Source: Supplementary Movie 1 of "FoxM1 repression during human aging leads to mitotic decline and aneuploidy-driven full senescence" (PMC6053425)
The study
The authors culture dermal fibroblasts from healthy male donors, from newborns to people in their eighties, and from a child with Hutchinson-Gilford progeria. They film the cells live at low passage number to examine how they divide.

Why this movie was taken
It is the neonatal example (label HDF N, human dermal fibroblast, neonatal) in a set that also includes cells from an 87-year-old donor. No drug treatment is mentioned for this movie. The cell expresses H2B-GFP (green, histone, marks chromosomes/DNA) and α-tubulin-mCherry (red, marks microtubules), introduced with lentivirus. Single panel, spinning-disk confocal, 60x objective; each frame is a maximum-intensity projection of a z-stack through the cell. One frame every 90 s; clock in min:s. The first stamp is printed oddly as "00:0-180", which appears to mean -180 s; the last is 43:30. No scale bar is visible in the first and last frames.

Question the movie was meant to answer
How do the chromosomes and microtubules of a neonatal fibroblast behave as it goes through division, and with what timing?

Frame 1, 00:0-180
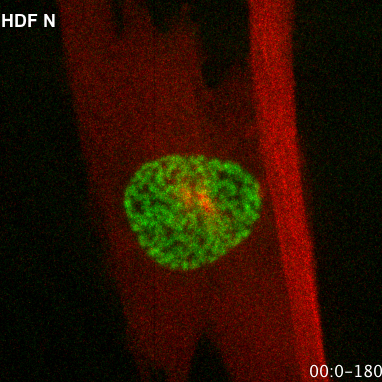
This is a skin fibroblast from a newborn donor, about to rebuild its interior for division. H2B-GFP reports how its DNA is packed, and α-tubulin-mCherry reports where tubulin is concentrated into microtubules. Normally, duplicated centrosomes separate and nucleate more microtubules while condensin compacts the chromosomes. Once the nuclear envelope breaks down, microtubules capture kinetochores, and the spindle assembly checkpoint delays anaphase until the chromosomes are attached. The movie times these steps in a young cell, a reference for divisions in older donors.

The cell is in prophase, probably late. Its chromatin has condensed into coarse, winding threads, many lying against the nuclear periphery, and the smooth oval outline suggests that the envelope is still intact. Tubulin is concentrated in two neighbouring foci over the nucleus, most likely the centrosomal asters lying on its surface, since the projection collapses above and below into one plane. They are still close together, so pole separation has far to go. The rest of the cytoplasm shows only dim, diffuse tubulin, consistent with loss of the interphase array, and the cell remains spread rather than rounded. The slender, brighter band alongside is probably a neighbouring fibroblast. The negative clock suggests that time zero marks a coming event, perhaps envelope breakdown.

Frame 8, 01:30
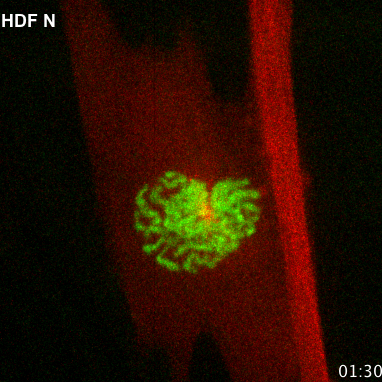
The fibroblast has entered prometaphase: its nuclear envelope has broken down, and cytoplasmic microtubules can now reach the chromosomes. The movie marks breakdown (NEB) at 00:00, confirming the earlier guess about time zero. Until then the chromatin mainly coarsened within an oval, and diffuse tubulin stayed 20 to 30% dimmer over the nucleus than around it, so the barrier still held. By 01:30 tubulin had filled that zone, the smooth boundary was gone, and the chromosomes had drawn inward, their projected area falling by about a quarter in 90 s. Separate threads remain at the rim of a dense, brighter H2B-GFP mass around the tubulin focus.

Two forces could drive the inward move: a contracting actomyosin network on the envelope remnants, and dynein carrying kinetochores along astral microtubules. In a human cell line the early crowding goes on largely without microtubules and depends on that network (PMC6634967), so actomyosin is a strong candidate, though neither marker shows it. The brighter H2B-GFP fits crowding and further compaction, rather than new histone.

The two tubulin foci have drawn together instead of separating and now look like one, with a cleft in the chromosomes beside it. The centrosomes are probably close together, or stacked in depth, so no bipolar spindle is visible. The cell's edges have begun to retract slightly, perhaps early rounding.

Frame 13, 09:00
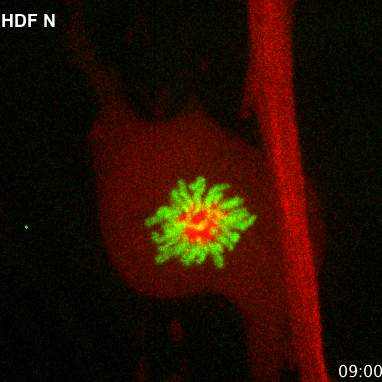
The fibroblast is in prometaphase, building a spindle inside a rosette of chromosomes. The chromosomes finished crowding inward by 03:00. Tubulin then spread from its small focus into dense central patches, while the chromosomes opened into a ring around them by 04:30 and resolved into shorter, thicker radial arms by 07:30. Centromeres are probably held inward by kinetochore–microtubule attachments while chromokinesins push the arms outward, as in the prometaphase rings of other human cells; condensin would shorten the arms.

Two main tubulin patches now flank a strip where tubulin and H2B-GFP overlap. This could be a short or tilted bipolar spindle with chromatin between its halves, or a bipolar spindle seen nearly end-on. Poles that have not yet separated could also make a rosette, and the projection cannot settle this.

The cell is also rounding steadily: its margins have drawn in, leaving thin tails and faint tubulin-containing remnants, probably as adhesions disassemble and cortical tension rises. No sister chromatids have separated.

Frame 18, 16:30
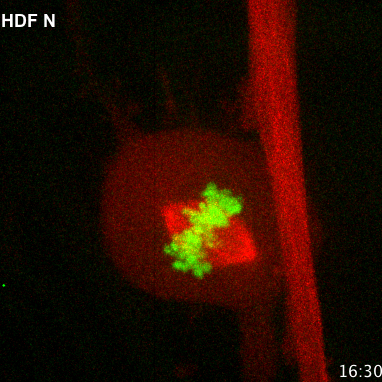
The fibroblast now has a clear bipolar spindle, with its chromosomes gathering at a metaphase plate, so this is late prometaphase. The rosette persisted until about 12:00 while tubulin accumulated inside it. By 13:30 one spindle pole had emerged beside the ring, and by 15:00 two tubulin-rich half-spindles flanked a chromosome band. That band is nearly as long as the rosette was wide, which favours the earlier end-on reading: a ring around a bipolar spindle, turned to be seen edge-on. Cortical dynein pulling on astral microtubules probably swung the axis toward the substrate plane, though pole separation could have contributed.

The band narrowed further by 16:30, as expected if chromosomes are congressing through kinetochore–microtubule forces and chromokinesins. It remains ragged, with chromatin projecting toward the smaller half-spindle; this inequality could reflect residual tilt or incomplete centring. The cell has become rounder, its corners drawn in. Sister chromatids have not visibly separated, consistent with the checkpoint still holding back anaphase.

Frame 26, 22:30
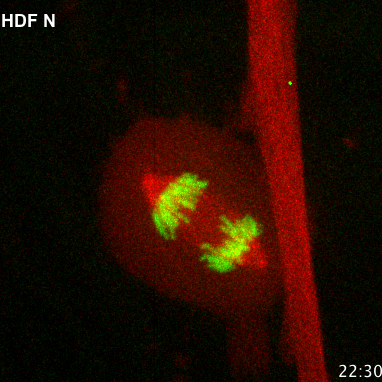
The fibroblast has completed metaphase and entered anaphase, pulling its sister chromatids apart, which implies that the checkpoint has been satisfied. The plate was compact but ragged at 18:00 and reached its narrowest at 19:30, with only a few arms sticking out; it also moved closer to midway between the poles, as expected when both sides pull on bi-oriented chromosomes. By 21:00, marked ANA, it had split into two facing chromatid sets still close together, about 21 min after envelope breakdown and within 90 s of that tight plate. APC/C-driven loss of securin and cyclin B probably freed separase to cut cohesin.

The sets then parted rapidly: by 22:30 a clear gap separates them, and arms trail behind centromere regions leading toward the poles. The shrinking tubulin wedges between poles and chromatids indicate anaphase A, as kinetochore fibres shorten. The poles have also moved about a third farther apart than at 19:30, so anaphase B overlaps it, probably through sliding of antiparallel microtubules and cortical dynein pulling. Weaker tubulin between the sets fits an early central spindle. No lagging chromosome is visible in the gap, at least in this projection. The cell has not furrowed yet.

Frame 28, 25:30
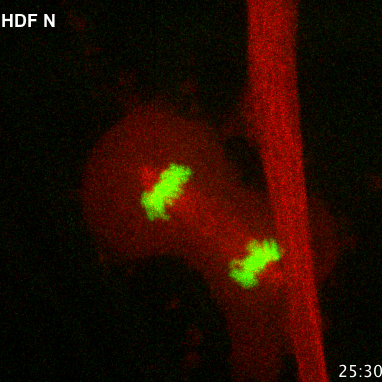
The fibroblast is in late anaphase and has begun cytokinesis. Its chromatid sets separated quickly until 24:00 and then about half as fast, with no visible chromatin left between them. The tubulin wedges at the poles shrank and dimmed, so anaphase A is probably almost finished and most of the later movement is spindle elongation. The trailing arms have drawn into compact, brighter H2B-GFP bars, consistent with the peak of compaction reached at the end of anaphase in another human cell line (PMC6028534).

Between the sets, a broad band of tubulin persists at roughly its earlier level while the polar wedges fade and the cytoplasm around it narrows, so the central spindle now stands out without having brightened. PRC1 and KIF4A probably bundle its antiparallel microtubules. By 25:30 the cortex has drawn in from both sides around it, about 4.5 min after marked anaphase onset. Centralspindlin and Ect2 probably activate RhoA at this equator, driving an actomyosin ring. The cell has also lengthened along the spindle, and one end now reaches past the neighbouring fibroblast, with room for a daughter on each side of the furrow.

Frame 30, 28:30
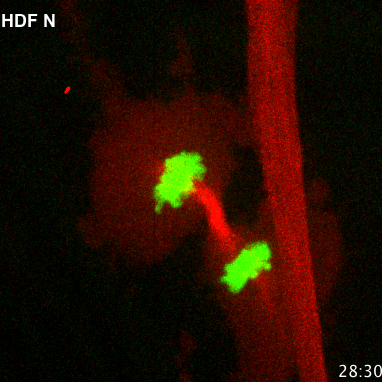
The fibroblast has driven its furrow in almost completely, going from late anaphase into telophase, with two daughters joined by a narrow bridge. By 27:00 the cortex had closed around the central spindle, whose tubulin now brightened strongly for the first time. By 28:30, about 7.5 min after anaphase onset, it formed one thin, twofold brighter bundle. The contractile ring probably squeezed the antiparallel microtubules together while centralspindlin and PRC1 cross-linked them, so the brightness need not mean new polymer. No distinct midbody is resolved, and abscission normally comes much later.

The chromatid sets have stopped separating since 25:30, so spindle elongation has paused or ended. Instead, the axis between them has swung by about 14 degrees and the bridge has bent, probably as the daughters shift against their adhesions. Their chromatin has merged into denser blocks with few distinct arms, one of them still jutting from the rim of one set. The polar wedges have dwindled, but a small patch of tubulin remains on the polar side of each set, probably around the centrosome. Nuclear envelope reassembly is probably beginning, though neither marker shows it. The daughter that looks larger, since the other is partly hidden behind the neighbouring fibroblast and leaves the field, has become angular, with extensions along former tails, suggesting early respreading.

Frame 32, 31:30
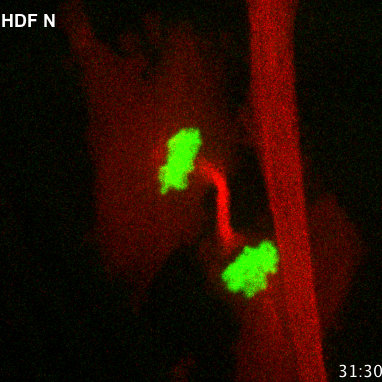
The two daughters are respreading and moving apart while still joined by a microtubule bridge. The larger daughter changes from a rounded body into a broad, angular sheet, advancing along its former tails. The smaller one widens beyond the neighbouring fibroblast. Falling Cdk1 activity probably lets integrin adhesions re-form while Rac-driven actin pushes the edges outward, although neither marker shows this.

After their pause the chromatin masses separate again, by nearly a fifth, mainly because the larger daughter's mass moves away. Daughter traction probably drives this. The bridge narrows by about a third and bends more, but its bright core gets no longer, so sliding that lengthens the bundle is an unlikely source of the movement, and the bridge is not being pulled straight; rotation of the daughters would explain the bend. It remains continuous, with no resolved midbody or abscission.

In the larger daughter a curved patch of tubulin now stands clear on the polar side of the chromatin, away from the bridge. It is probably the former spindle pole, still nucleating microtubules.

The chromatin is still compact. The smaller daughter's mass looks broader and dimmer on its polar side, which could be early decondensation or merely tilt.

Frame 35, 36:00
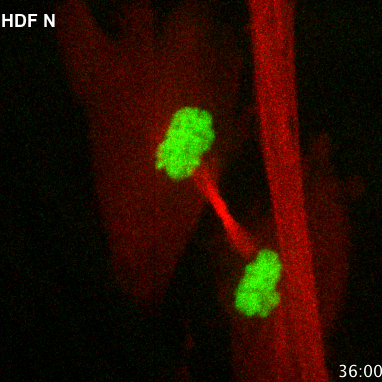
The daughters are rebuilding interphase nuclei: their chromatin is now decondensing, about 15 min after anaphase onset. In the larger daughter, the narrow H2B-GFP bar widens progressively into a dimmer, mottled, rounded mass with half again its projected area, as expected when similar amounts of histone fill a larger volume, though tilt may add to the apparent widening. The smaller daughter's mass also dims and broadens until 34:30, then looks narrower as it turns more edge-on, so its smaller net gain need not mean that it lags. Phosphatases PP1 and PP2A probably reverse mitotic phosphorylation, while import through a re-forming envelope swells each nucleus. Neither marker shows the envelope.

The bridge stays bent until about 33:00, then straightens by 36:00 as the chromatin masses move almost a quarter farther apart. Its bundle hardly changes length meanwhile, so the masses are moving away from its ends and straightening it rather than stretching it, probably as the larger daughter spreads and tapers at one end. Its microtubules fan out at both ends but remain continuous, with no resolved midbody gap or abscission.

The polar tubulin patch in the larger daughter persists as an arc along the chromatin, probably centrosomal microtubules spreading over the new nucleus.

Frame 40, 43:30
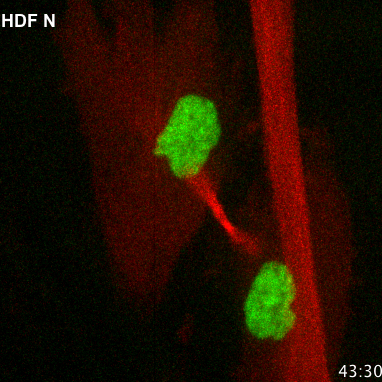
The daughters are passing from telophase toward early G1, with nuclei swelling and an interphase microtubule array appearing before the cells have separated. About 22 min after anaphase onset, both chromatin masses are larger, smoother and more finely mottled. Since 36:00 the larger daughter's nucleus has grown by about a fifth in projected area and the smaller one's by about a third, so it has largely caught up. Import through a resealed envelope probably drives this. Each nucleus's total H2B-GFP stays nearly constant, so its dimming reflects spreading of the same histone, with little bleaching.

In the larger daughter, the polar tubulin patch opens by 40:30 into fibres radiating from a focus beside the nucleus. The former spindle pole is probably becoming the centrosomal organizer of the interphase array. Overlap with the neighbouring fibroblast hides this step in the other daughter.

Each nucleus keeps an irregular outline. One has a small projection that traces back to the arm jutting from its chromatid set in telophase; the other has a notch beside its dimmer lobe. No separate micronucleus is visible.

The bridge bends again by 37:30. As the smaller daughter's nucleus moves away, the bundle's flared end no longer reaches it, and that flare thins and fades while the bright core shortens by about a third, probably through microtubule disassembly. The core remains continuous, so abscission is not visible before the movie ends.

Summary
The dividing fibroblast uses microtubules to gather, align and separate its compacted chromosomes, then divides its cytoplasm between the two sets. At -180 s its chromatin was already threadlike and its two tubulin foci, probably centrosomes, lay close together. After nuclear envelope breakdown (marked 00:00), tubulin entered the nuclear space and the chromosomes moved inward; from 04:30 to about 12:00 they formed a rosette around growing tubulin patches, while the cell rounded. A bipolar spindle with a chromosome band was clear by 15:00, and the plate was tightest at 19:30. Sister sets were apart at 21:00, the marked anaphase onset, presumably after checkpoint release and cohesin cleavage. Kinetochore-fibre shortening and spindle elongation then separated them. Furrowing was visible by 25:30 and left a thin microtubule bridge by 28:30. The daughters respread by 31:30, and their chromatin decondensed visibly by 36:00. By 40:30 microtubules radiated from a focus beside one nucleus. At 43:30 the nuclei were larger and smoother, but the bridge persisted.

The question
The movie answers the question clearly for this one cell, from late prophase to early nuclear re-formation. Envelope breakdown to anaphase took about 21 min, within the 90 s sampling. Anaphase onset to visible furrowing took about 4.5 min, and to a narrow bridge about 7.5 min. The chromosomes passed from rosette (09:00) to plate (16:30 to 19:30) and separated without a visible laggard or micronucleus (22:30, 25:30, 43:30), though projection could hide small errors. The movie does not show prophase onset, abscission or a distinct midbody. Whether this timing is typical of neonatal cells, or differs with age, needs many cells and the older donors.

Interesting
The probable centrosomes were still adjacent at envelope breakdown, so this cell may complete pole separation in prometaphase. That route is seen in roughly 40 to 45% of cells in several cultured lines and raises attachment errors without lengthening mitosis (PMC3509025); here no laggard followed. I am moderately sure, because stacking in depth could mimic closeness. Centrosome labelling with 3D tracking would test it, together with partial Eg5 inhibition.

The larger daughter re-extended along the tails left by the rounding mother, and nearly all of its area at 43:30 lies inside her original outline, whereas the other daughter also spread onto new ground beyond the neighbouring fibroblast. Retraction fibres and their adhesions are known to guide respreading this way (PMC7614879). I am fairly sure of the match but not of the mechanism here. Labelled integrins and micropatterned substrates would test it, as would blocking active integrin.

At 43:30 one nucleus has a projection, which traces back to a chromosome arm jutting from the rim of its chromatid set by 27:00 and ends up near the microtubule focus. An arm left out of the compact block may be wrapped separately by the new envelope, so that nuclear shape records how the set was packed. The other nucleus's notch has a less certain origin. Confidence is moderate for the tracing and low for the cause. Lamin, BAF and centrosome markers in many divisions would test it.

